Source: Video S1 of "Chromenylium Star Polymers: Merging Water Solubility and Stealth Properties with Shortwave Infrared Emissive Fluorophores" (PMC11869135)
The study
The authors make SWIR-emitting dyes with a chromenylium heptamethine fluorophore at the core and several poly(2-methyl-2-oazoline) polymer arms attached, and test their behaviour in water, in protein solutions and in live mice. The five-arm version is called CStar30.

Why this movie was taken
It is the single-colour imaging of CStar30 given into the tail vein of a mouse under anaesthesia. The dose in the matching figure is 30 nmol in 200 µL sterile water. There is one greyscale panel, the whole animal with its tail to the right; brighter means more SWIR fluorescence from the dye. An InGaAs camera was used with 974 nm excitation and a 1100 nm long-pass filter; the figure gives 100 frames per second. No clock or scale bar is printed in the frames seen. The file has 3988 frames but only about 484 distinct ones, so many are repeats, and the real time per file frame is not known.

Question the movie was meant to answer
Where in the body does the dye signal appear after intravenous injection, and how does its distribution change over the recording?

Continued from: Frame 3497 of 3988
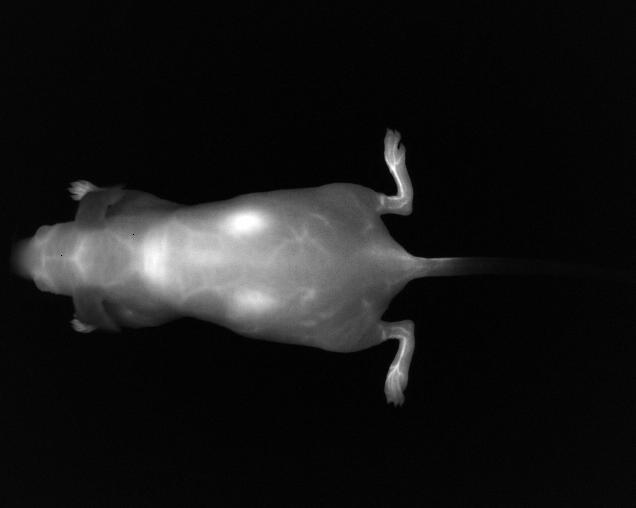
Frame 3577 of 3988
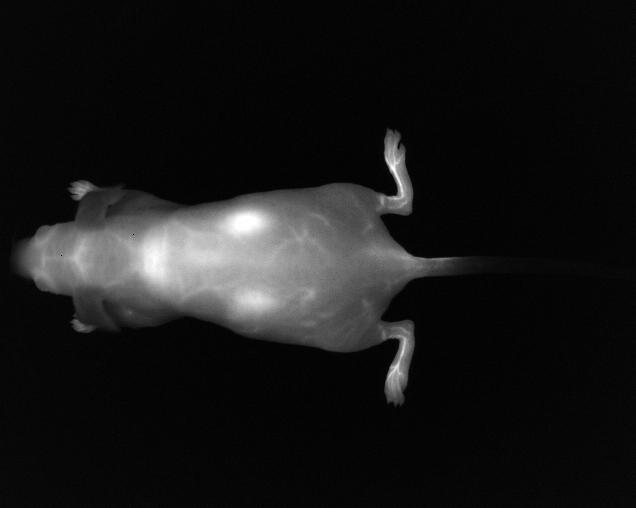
The mouse takes one breath soon after this interval opens and then rests to its end, and the CStar30 distribution barely changes. The waist draws in, the band behind the shoulders softens and both presumed kidneys slip toward the tail; all three recover quickly and then hold. The right kidney's brief brightening belongs to that stroke, and its saturated core cannot show a lasting trend. The left kidney gains only about 1% at rest, much like the nearby skin. Any renal build-up beyond this body-wide drift is therefore too slow to detect, and no bladder signal stands out.

The darker rounded area in front of the left kidney softens during the breath and is well outlined throughout the rest, which favours a real, less dye-filled organ over chance overlap. Its left-sided position fits the stomach, but its identity remains a guess.

The skin and hind-paw vessels stay crisp, again consistent with much of the dye remaining in blood. The tail shifts a little, so its slightly weaker bright edge does not show drainage.

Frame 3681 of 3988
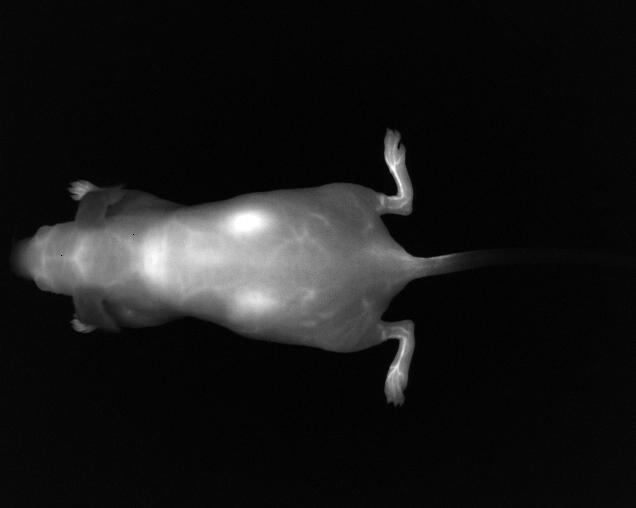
The mouse takes a breath at the start of this interval and another at its end, while CStar30 keeps nearly the same distribution. In both strokes the waist narrows and the presumed kidneys slip toward the tail, then return. The second is already relaxing in the last frame, which explains why the midtrunk looks smoother and slightly brighter and the band behind the shoulders has lost some crosswise detail. The left kidney's slightly fuller look belongs to this stroke; at rest it gains only about 1%, as nearby skin does. No bladder signal stands out.

The tail makes the most sudden movement. Shortly after the first breath it flicks toward the animal's right, then comes about halfway back and settles, still bent to that side. The flick falls between the two breaths, so breathing does not drive it; tail muscles or outside handling could be responsible. Its bright basal edge changes with the bend, which says nothing reliable about venous drainage.

The skin and hind-paw vessels remain crisp, consistent with much of the dye still in blood.

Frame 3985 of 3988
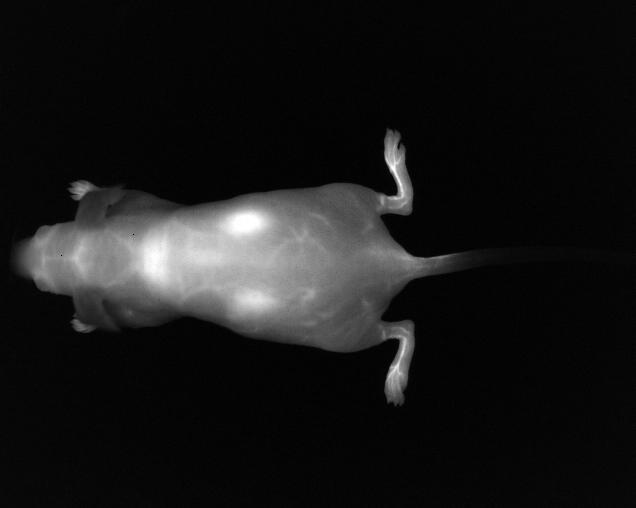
The mouse recovers from the breath seen in the previous frame, takes three more at the usual spacing, and ends the recording at rest, with CStar30 still distributed much as before. Each stroke narrows the waist and pushes both presumed kidneys toward the tail, and each is undone. The darker area in front of the left kidney is clearly outlined again at rest, consistent with a less dye-filled organ such as stomach.

At rest the left kidney gains nearly 2%, matched by nearby skin; the right kidney's core is at the top of the recorded range, and its bright outline only widens slowly. Over the whole movie, dye passed from the tail to the chest, then to head and limbs, and later to skin vessels. Both presumed kidneys rose faster than the nearby body until about frame 2300, and afterwards climbed in step with it. Crisp vessels in skin and hind paws suggest that much CStar30 remains in blood. The paw vessels do stand out a little less against their surroundings than earlier, which fits slow capillary filling or slight leakage. The kidney signal fits blood flow plus retention or early filtration, but no bladder signal stands out from this side, so excretion is not shown.

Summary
The circulation carries CStar30 from the tail veins through the lungs to the whole body. Dye enters the tail near frame 30; a faint off-midline streak that fits the vena cava precedes a chest pair (about frame 100) that fits lungs on first pass. The head lights near frame 150, the forepaws just after and the hind paws near 205, and by frame 697 dye forms a body-wide blood pool. The tail base is brightest near frame 650 and then drains; the head levels off near 900 while other tissues keep filling. Skin vessels over the hind back emerge late (about 1200–1900). Near frame 1740 a last slug moves from the right tail vein into the pelvis.

The mouse breathes regularly throughout. Each breath shifts both presumed kidneys about 1% of body length tailward, draws in the waist and softens the chest band. Breaths lie about 56 file frames apart early and about 90 later, as would fit deepening anaesthesia if frames are evenly timed.

Between breaths, the left kidney stands 13% above nearby tissue near frame 550, 40% by 1913 and 44% by 2300, then stays there. From 2569 to the end kidney and skin both rise about 15%, head and paws somewhat less. The right kidney's core reaches the top of the recorded range near 2300 and cannot report further gain. Renal build-up relative to the body is therefore likely before about 2300, and not separable afterwards.

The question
The movie answers this partly. Dye appears first in the tail, probably vena cava and lungs (frame 121), then head and paws (209), blood throughout the body with paired flank signal (697), and skin vessels (1673–1913). The distribution shifts toward two flank organs, probably kidneys from their pairing, position and movement with breathing (2025, 2193). A commentary on this dye also names vasculature and kidney in whole-body images after intravenous dosing (PMC11868956). Crisp vessels to the end suggest that much dye remains in blood, although hind-paw vessels lose some contrast against their surroundings, which fits slow capillary filling or slight leakage. Liver is not separable from the midtrunk glow. No bladder signal stands out from the back, so excretion is not shown. Real durations are unknown, but about 50 breaths pass; at the 0.8–1.4 s intervals used for isoflurane-anaesthetised mice (PMC8909479) that would be roughly a minute, perhaps too short for urine to collect. Brightness is not concentration.

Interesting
1. The right presumed kidney is brighter than the left from its first appearance, by nearly half near frame 550 and about a third near 1913, before its core saturates. The cause could be unequal depth, uneven illumination, overlying liver signal, or different perfusion or retention. I am confident of the asymmetry; its early onset and slow decline favour an optical cause or overlying blood. Turning the mouse, imaging excised kidneys and sectioning them would test this, and would show whether dye sits in vessels, glomeruli or tubules.

2. Skin vessels of the back become visible well after the head and paws: paw vessels are sharp by frame 697, back vessels reach full contrast only near 1913. This could reflect slow cutaneous flow, perhaps from anaesthesia or cooling, or late venous filling. The delay is clear, the cause uncertain. Warming the skin or giving a vasodilator while measuring laser Doppler flow would test it.

3. The waist draws inward with every breath as the kidneys move tailward (clear at frames 2297 and 2388). Diaphragm-dominated breathing with a weakly braced chest wall could cause this. I am sure the movements coincide, less sure of the mechanism: isoflurane-anaesthetised mice on their backs showed no phase shift between chest and abdomen (PMC8909479). Varying anaesthetic depth and posture while recording chest motion and diaphragm activity would test it.

